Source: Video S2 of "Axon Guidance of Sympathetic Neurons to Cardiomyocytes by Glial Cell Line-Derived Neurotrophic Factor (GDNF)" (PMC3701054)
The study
The authors culture sympathetic neurons (SNs) from the superior cervical ganglia of 1-day-old rats near, but initially separated from, neonatal rat ventricular myocytes (VMs), and test what glial cell line-derived neurotrophic factor (GDNF) does to axon growth and to the coupling between the two cell types.

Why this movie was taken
Other cultures had GDNF added to the medium; here the myocytes themselves are the source. Three cell groups are plated in a triangle about 1 mm apart: VMs infected with an adenovirus encoding GDNF (AdGDNF-VMs, upper left), mock-transfected control VMs (Mock-VMs, upper right) and, by elimination, SNs (bottom). No GDNF is added to the medium. Time-lapse microscopy runs from 0 to 160 h after the separating glass ring is removed; 80 frames, so about 2 h apart if evenly spaced. No fluorescent marker is described for the movie, and the colours are not explained. No clock or scale bar is visible in the frames supplied.

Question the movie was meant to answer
Do axons grow out of the neuron group over time, and does their growth differ between the sides facing the two myocyte groups?

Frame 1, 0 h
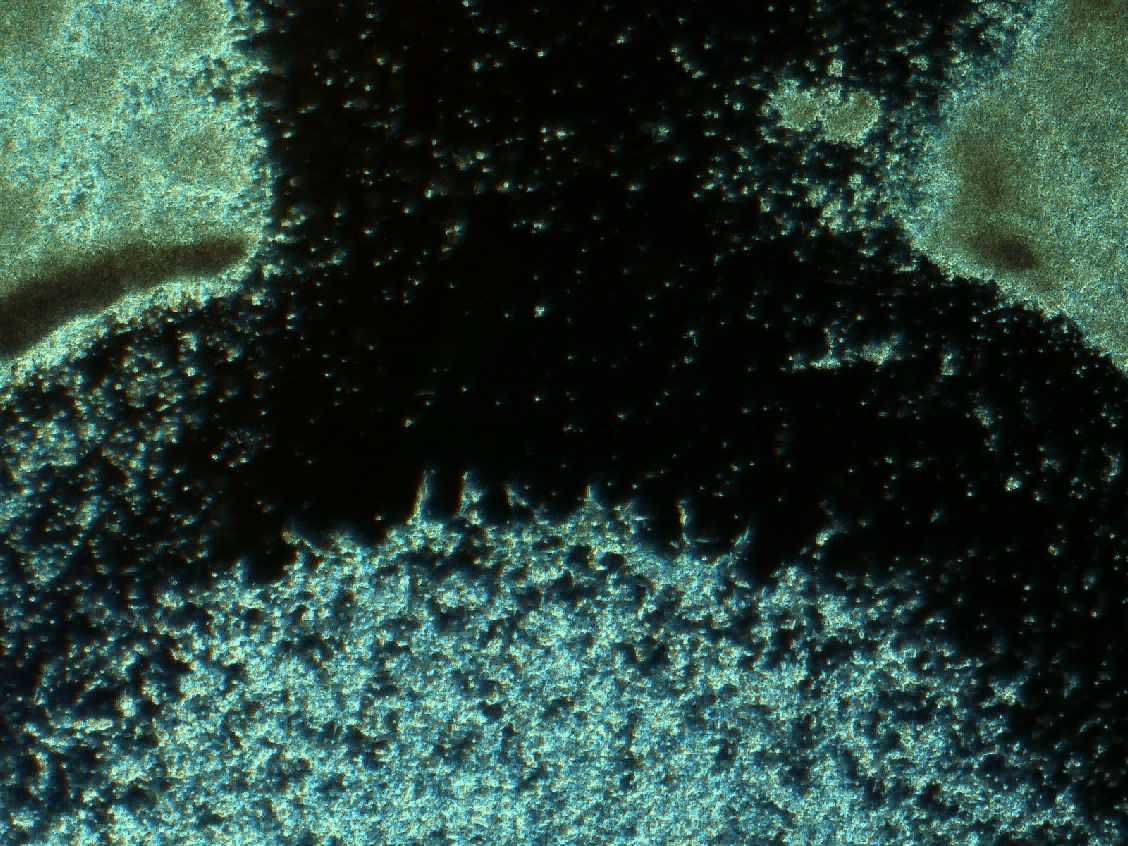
Sympathetic neurons from the superior cervical ganglion normally send axons to the heart, guided and sustained by target-derived factors, classically NGF. GDNF is another candidate: in other work it acts through GFRα co-receptors and the RET kinase, whose signalling supports neuronal survival and cytoskeletal growth at the axon tip. Here the two myocyte groups offer the neurons a choice. Both can release the usual cardiac factors, but the AdGDNF-VMs should secrete extra GDNF, probably forming a diffusible gradient, so the Mock-VMs control for general myocyte attraction.

At 0 h the three populations are still separate. The myocytes form two dense sheets, while the neuron group, seen unlabelled by scattered light, is a packed, granular mass with a ragged front. A few short, tapered projections stand out from that front into the nearly empty central gap; they may be early neurite bundles or just clumped cells at the edge, and none reaches a myocyte group. The gap is not perfectly clean: scattered cells of unknown type lie in it, and they are denser between the neurons and the AdGDNF-VMs than on the opposite flank. That uneven start matters, because stray cells could supply adhesion or factors, or hide thin axons, so later asymmetry must be judged against it.

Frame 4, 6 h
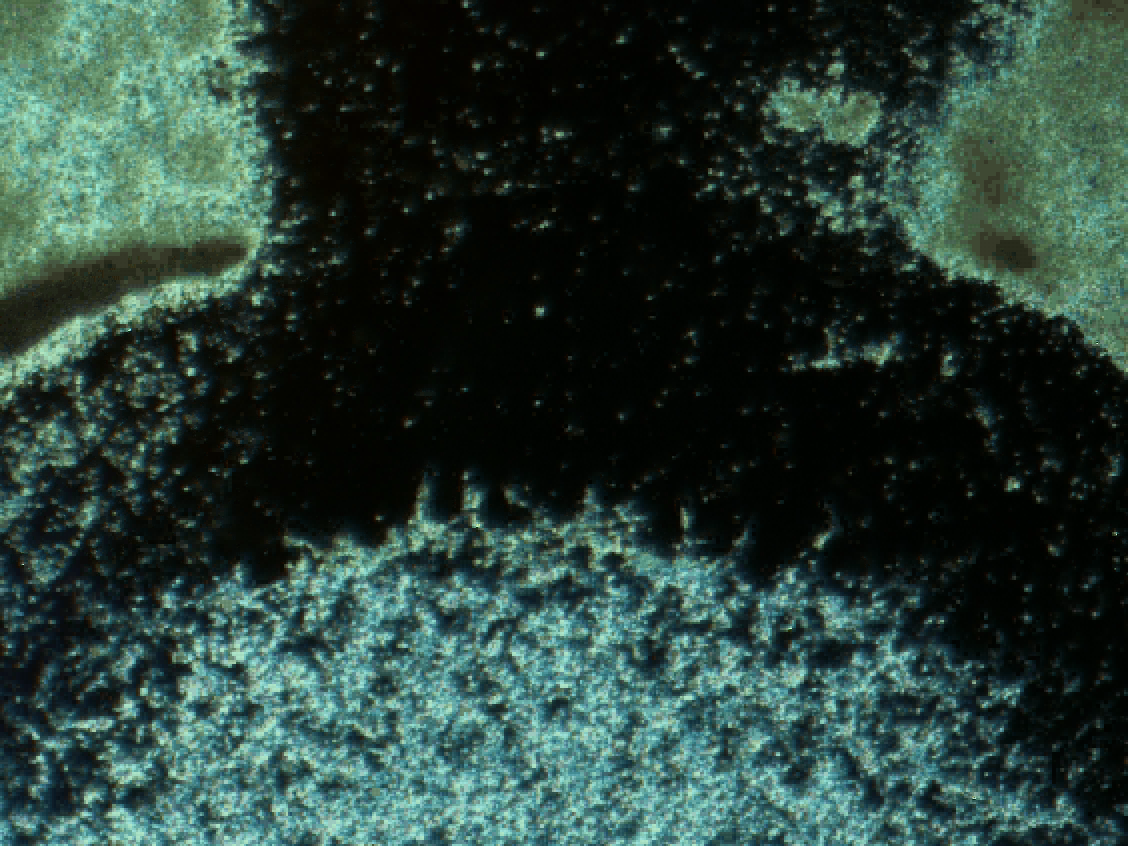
The neuron group has not visibly begun to cross the gap by 6 h, but this stillness is weak evidence. The 6 h frame matches the 0 h frame down to the grain of the mass, far more closely than either matches the 2 and 4 h frames between them. At those times the central front lies slightly further back and the projections are shorter and fainter. Taken in order, the projections would have withdrawn and regrown to the same shape, which living cells are unlikely to do; frames repeated or shown out of sequence would explain it better. In that case the projections may be lengthening slowly, as neurite bundles or elongated cells would, although the coarse 2 h frame makes this only a guess.

In other work, sympathetic axons supplied with NGF grow tens of micrometres per hour, so thick bundles already elongating at that rate for 6 h should stand out. A lag is plausible: the neurons may still be rebuilding growth cones after dissociation, while secreted GDNF may still be accumulating and spreading across the gap. In the study's companion NGF culture the neuron edge also changes little over the first few hours before it sends out processes.

The myocyte margins and most scattered cells hold their positions, so the uneven starting background persists.

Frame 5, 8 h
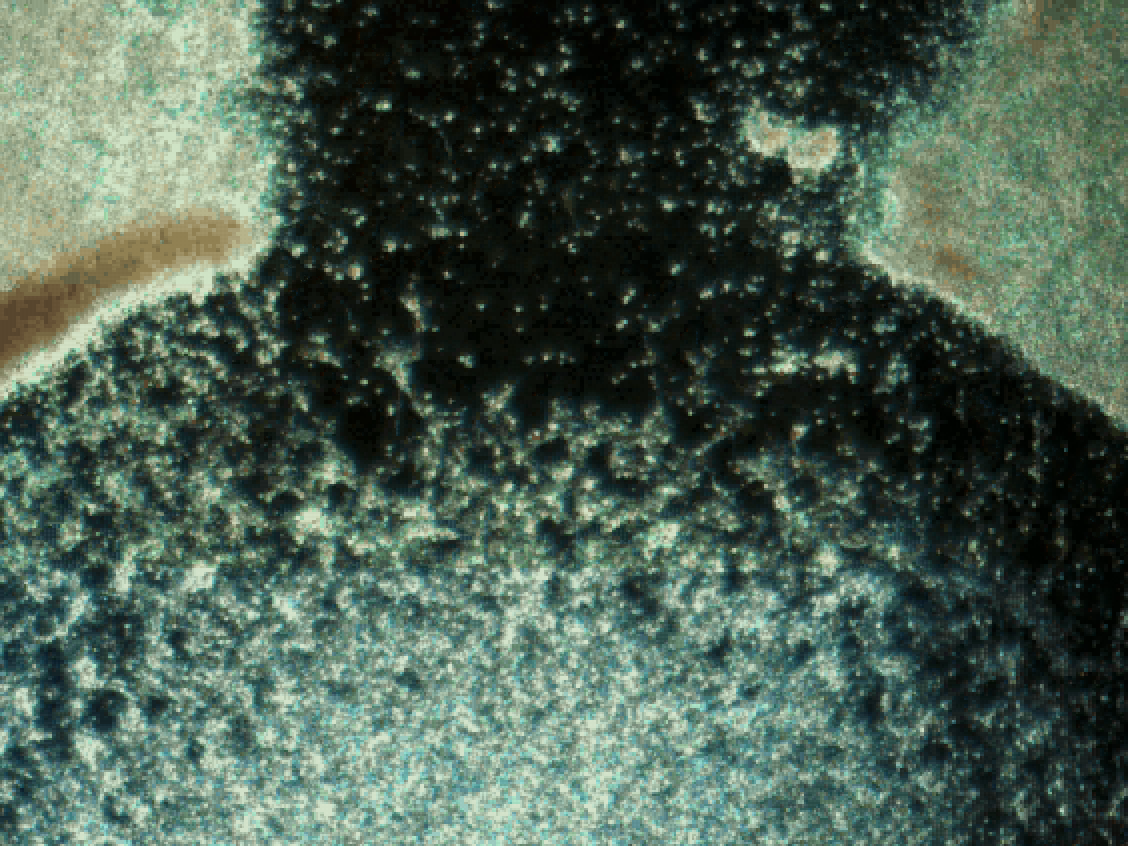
The neuron group has extended well into the gap. Its ragged front has become a broad, porous meshwork reaching past the old short projections, with a few thin strands ahead of it. The dish was reframed here, slightly smaller and tilted, and both myocyte margins and the clumps near the Mock-VMs shift together as one rigid picture; the two myocyte groups have therefore not approached each other. Reframing moves the neuron front very little. If the groups are about 1 mm apart, its centre has really gained roughly 0.3 mm, so most of this advance is outgrowth.

That is too far for axons growing tens of micrometres per hour to cover in a single 2 h step, and nearly all the loose cells in the gap have changed places as well. The recording was therefore probably interrupted, and the outgrowth took longer than the label suggests. Neurites and migrating non-neuronal cells probably advanced together, since single axons cannot be resolved.

Bright material now nearly fills the space between the neurons and AdGDNF-VMs, while a dark strip remains along the Mock-VMs. That fits a GDNF bias, but the AdGDNF flank began denser, so this frame cannot establish attraction.

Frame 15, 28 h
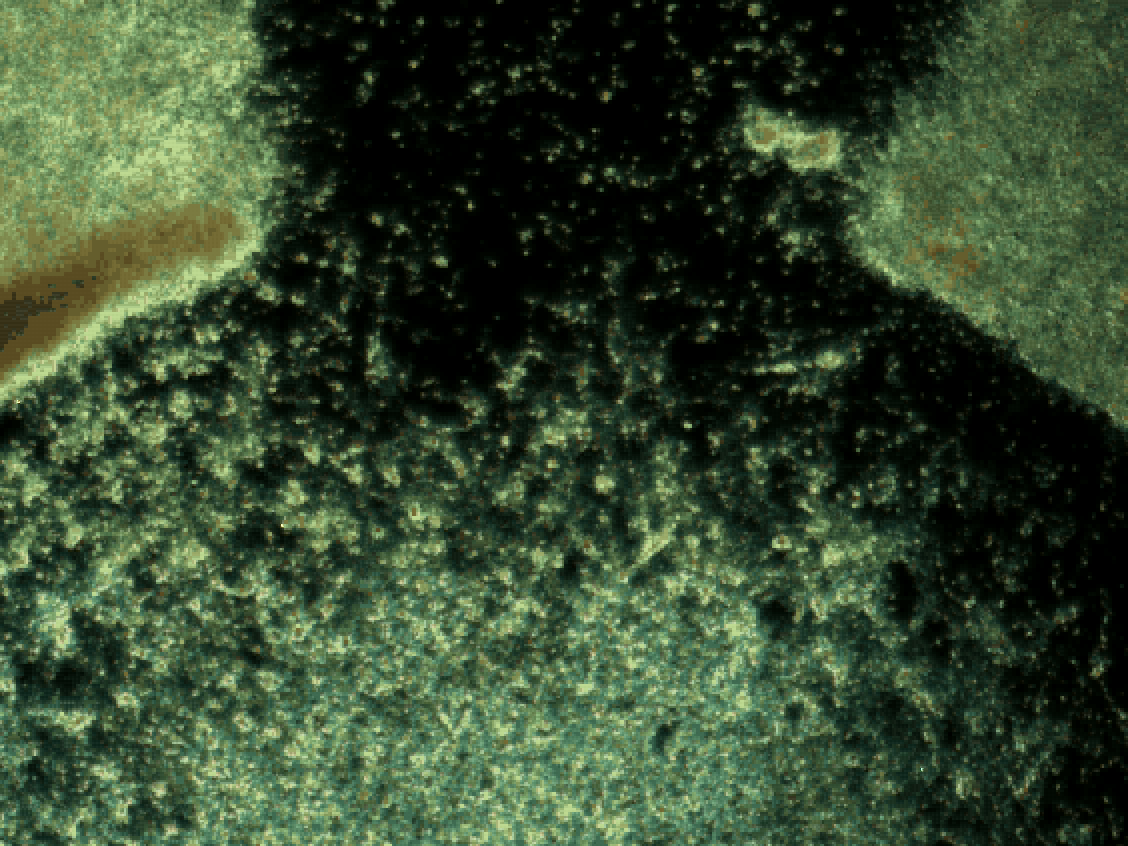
The neuron group now advances slowly after its large early gain. Growth between 8 and 14 h cannot be timed, because the 12 and 14 h frames look like an earlier stage than the 8 and 10 h ones, with a larger empty pocket facing the AdGDNF-VMs, and are probably out of sequence. From about 18 h, the meshwork loosens and reorganises and short strands extend from it. By 28 h they reach well into the central gap, and the pocket facing the AdGDNF-VMs has largely filled. The myocyte margins and the clump beside the Mock-VMs stay put, so the neuron-side material is what moved.

If the groups are about 1 mm apart, the central front gained around 100–200 µm in this interval, slow for freely elongating sympathetic axons. Growth cones may be advancing with migrating glia or fibroblasts, which this unlabelled view cannot separate.

Growth into the centre shows that outgrowth is not confined to the AdGDNF side. The strip beside the Mock-VMs remains sparse, which fits a GDNF bias but also the uneven start.

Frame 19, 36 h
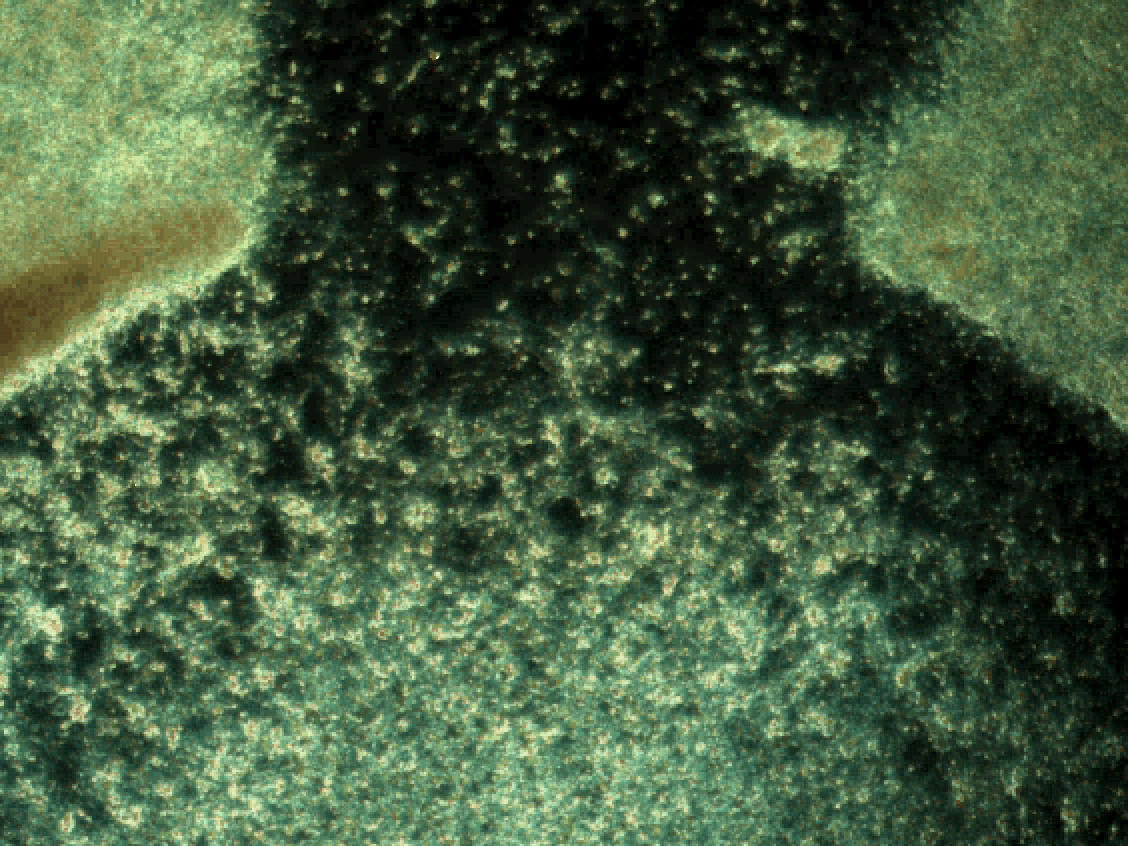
The neuron-side network is thickening behind a leading edge that advances little. Fine strands reach into the central gap around 30 h, are largely gone by 32 h, and only partly reappear, so the farthest reach at 28 h was partly temporary. Such reversals would fit growth cones or neurite bundles extending and retracting before they adhere firmly, though motile non-neuronal cells could do the same.

Behind the edge, material fills in, most clearly on the inner part of the front that faces the Mock-VMs, where cover rises from roughly two-fifths at 28 h to three-fifths by 34 h. The 36 h frame is brighter and hazier, which exaggerates specks farther across the gap, but this filling is already present before the haze. The meshwork facing the AdGDNF-VMs stays dense up to the myocyte margin while gaps open and close between clumps, probably as neurites and cells pull together into thicker aggregates.

The outer Mock-VM flank remains sparse, with no clear crossing. Because the main gain is on the Mock-facing side of the front, this interval adds little support for GDNF attraction; the AdGDNF side was already nearly full and had less room to gain.

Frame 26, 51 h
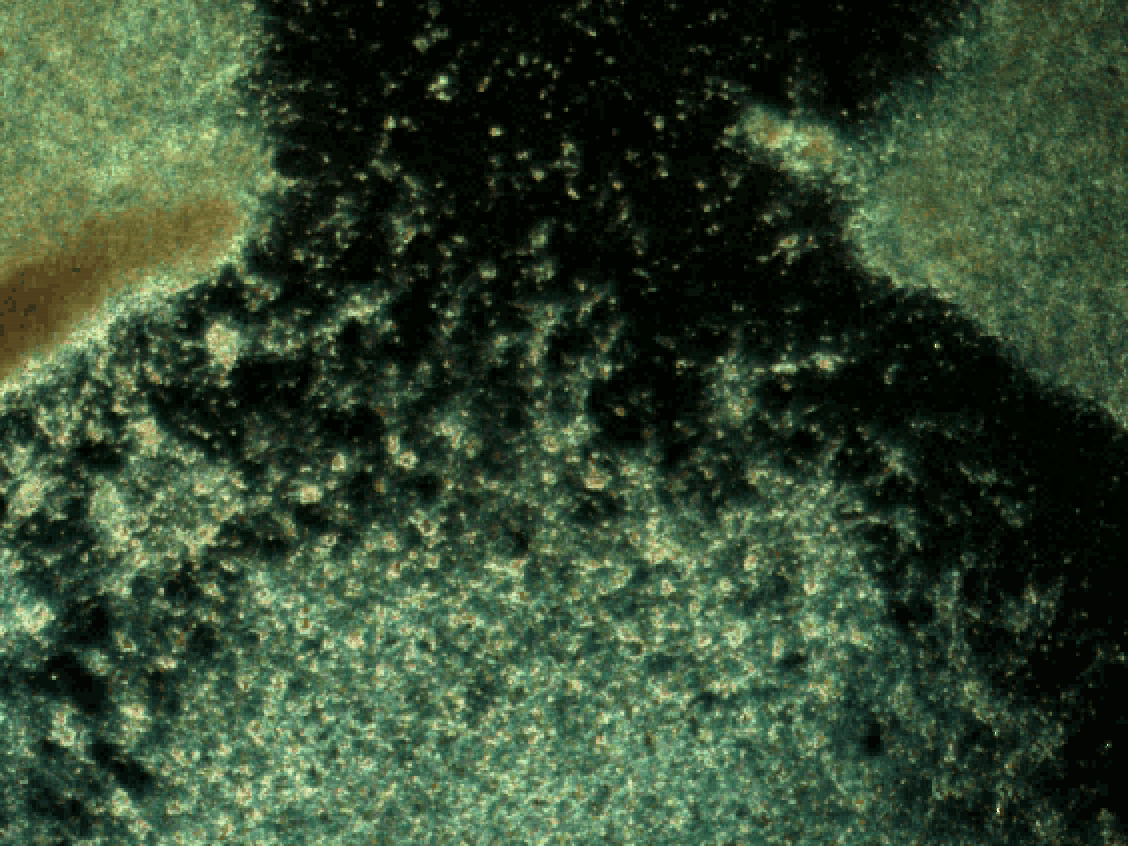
The neuron-side network facing the AdGDNF-VMs is condensing rather than simply filling in. Its fairly continuous meshwork breaks up from about 45 h: material gathers into a compact island and a smaller clump near the myocyte margin, while the gaps around them widen and mostly persist to 51 h. Overall contrast rises too, exaggerating the gaps, but the lasting clumps indicate real reorganisation. Neurites bundling and pulling cells together under tension would explain it; local retraction or cell loss could contribute.

In the centre, a thin strand reaches into the gap at 38–41 h, and a changing branched network occupies that zone through 51 h. This modest advance looks steadier than the brief extension at 30 h, though it could include migrating non-neuronal cells.

Short strands also project on the Mock-VM flank, without a clear crossing. The AdGDNF side keeps more material, but its thinning means that density alone is a poor measure of attraction.

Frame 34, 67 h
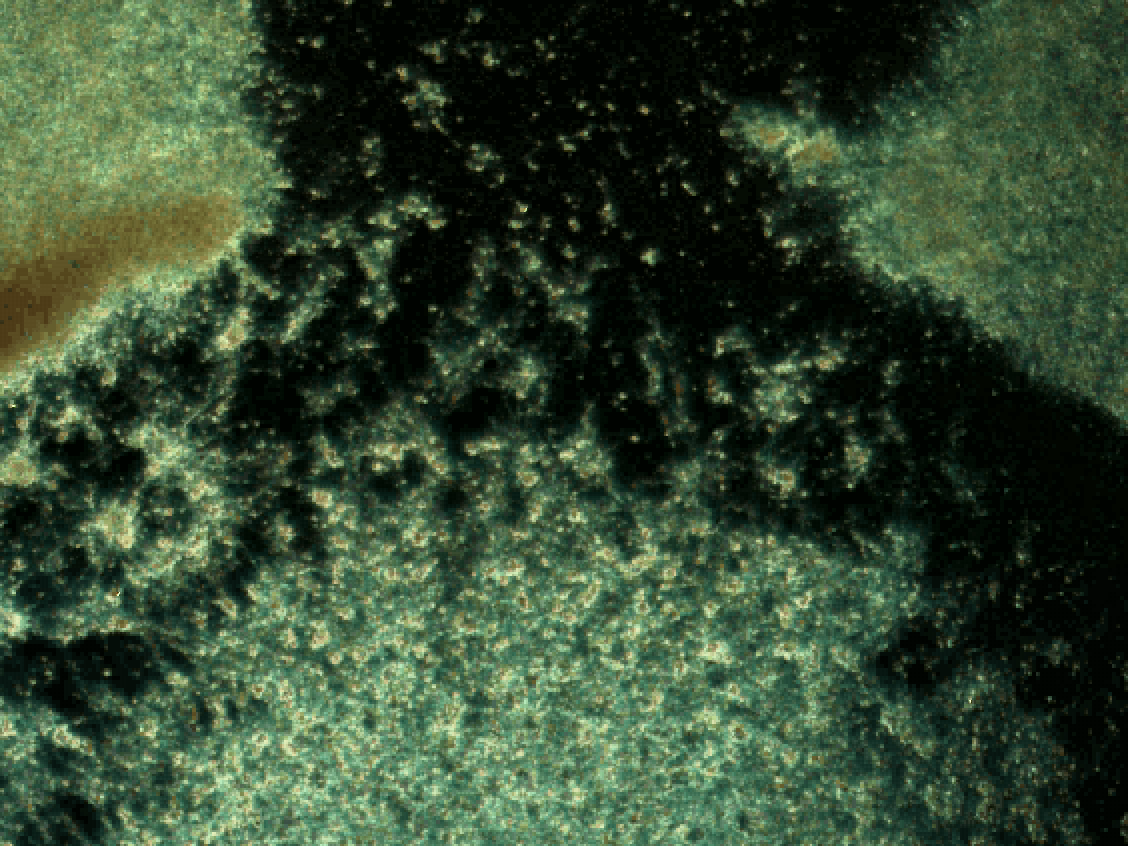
The neuron-side network is pulling into clumps joined by strands, on both flanks. Facing the AdGDNF-VMs, the compact island opens from about 59 h into a ring around a sparse centre, and the gap between it and the neuron mass below widens. Fine, roughly parallel strands fringe that gap, as expected if neurite bundles or elongated non-neuronal cells are stretched between adhesion points. This favours tension over simple cell loss, though death or detachment could still contribute.

Ahead of the main mass, clumps and short strands now extend closer to the corner of the AdGDNF-VM sheet, becoming clearer from 61 h. On the other flank, a cluster moves outward by roughly 0.15 mm, its sideways shift being toward the Mock-VM side, while the dense front behind it draws back and leaves it partly isolated. Migrating cells with trailing neurites could do this, or a changing balance of pull among its strands. The outer Mock-VM flank thins.

Material therefore shifts outward on both sides, which argues against growth toward GDNF alone. More of it lies near the AdGDNF-VMs, which fits GDNF attraction, but the uneven start and local adhesion could also explain that; no axon contact with myocytes can be resolved.

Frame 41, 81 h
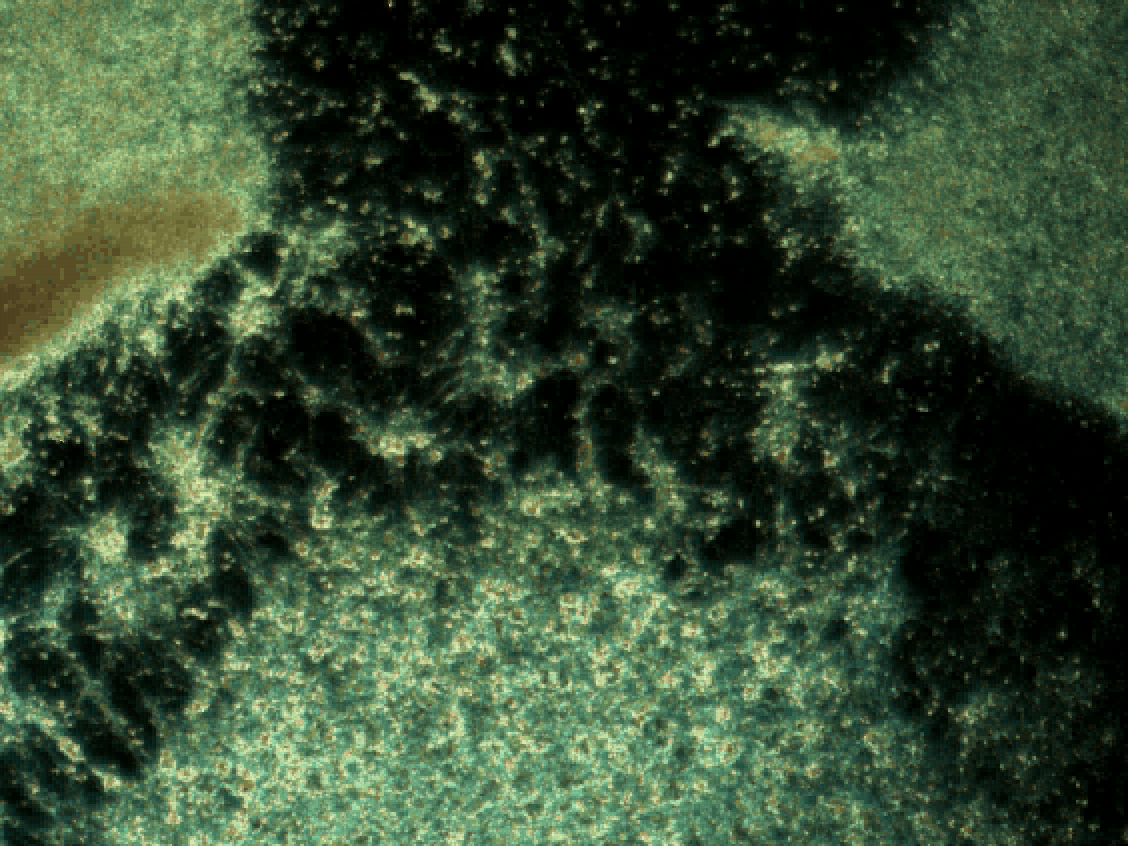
The neuron mass itself is now drawing back as its surrounding network contracts. Its edge recedes across the centre as well as facing the AdGDNF-VMs, by around 0.2 mm centrally if the groups are about 1 mm apart, and coarse parallel strands span the widened gap by 81 h. The ring facing the AdGDNF-VMs narrows: one side gathers into a bright, elongated clump, with a second lobe still separated from it. Strands running straight between aggregates are what tension on bundled neurites or elongated glia and fibroblasts would produce, and material visibly gathering as gaps open argues against cell loss alone.

From the clump, a strand-like chain now runs to material against the corner of the AdGDNF-VM sheet. This is the clearest bridge so far, although axon contact remains unresolved. Branching columns also reach further up the central gap from about 73 h; higher contrast from 77 h probably exaggerates the scattered specks.

Toward the Mock-VMs, the cluster stops moving outward and narrows into a column tethered to the front by thin strands, without a clear crossing, while the outer flank thins. The asymmetry has therefore grown, consistent with GDNF attraction, but the AdGDNF side's denser start could also have favoured bridging.

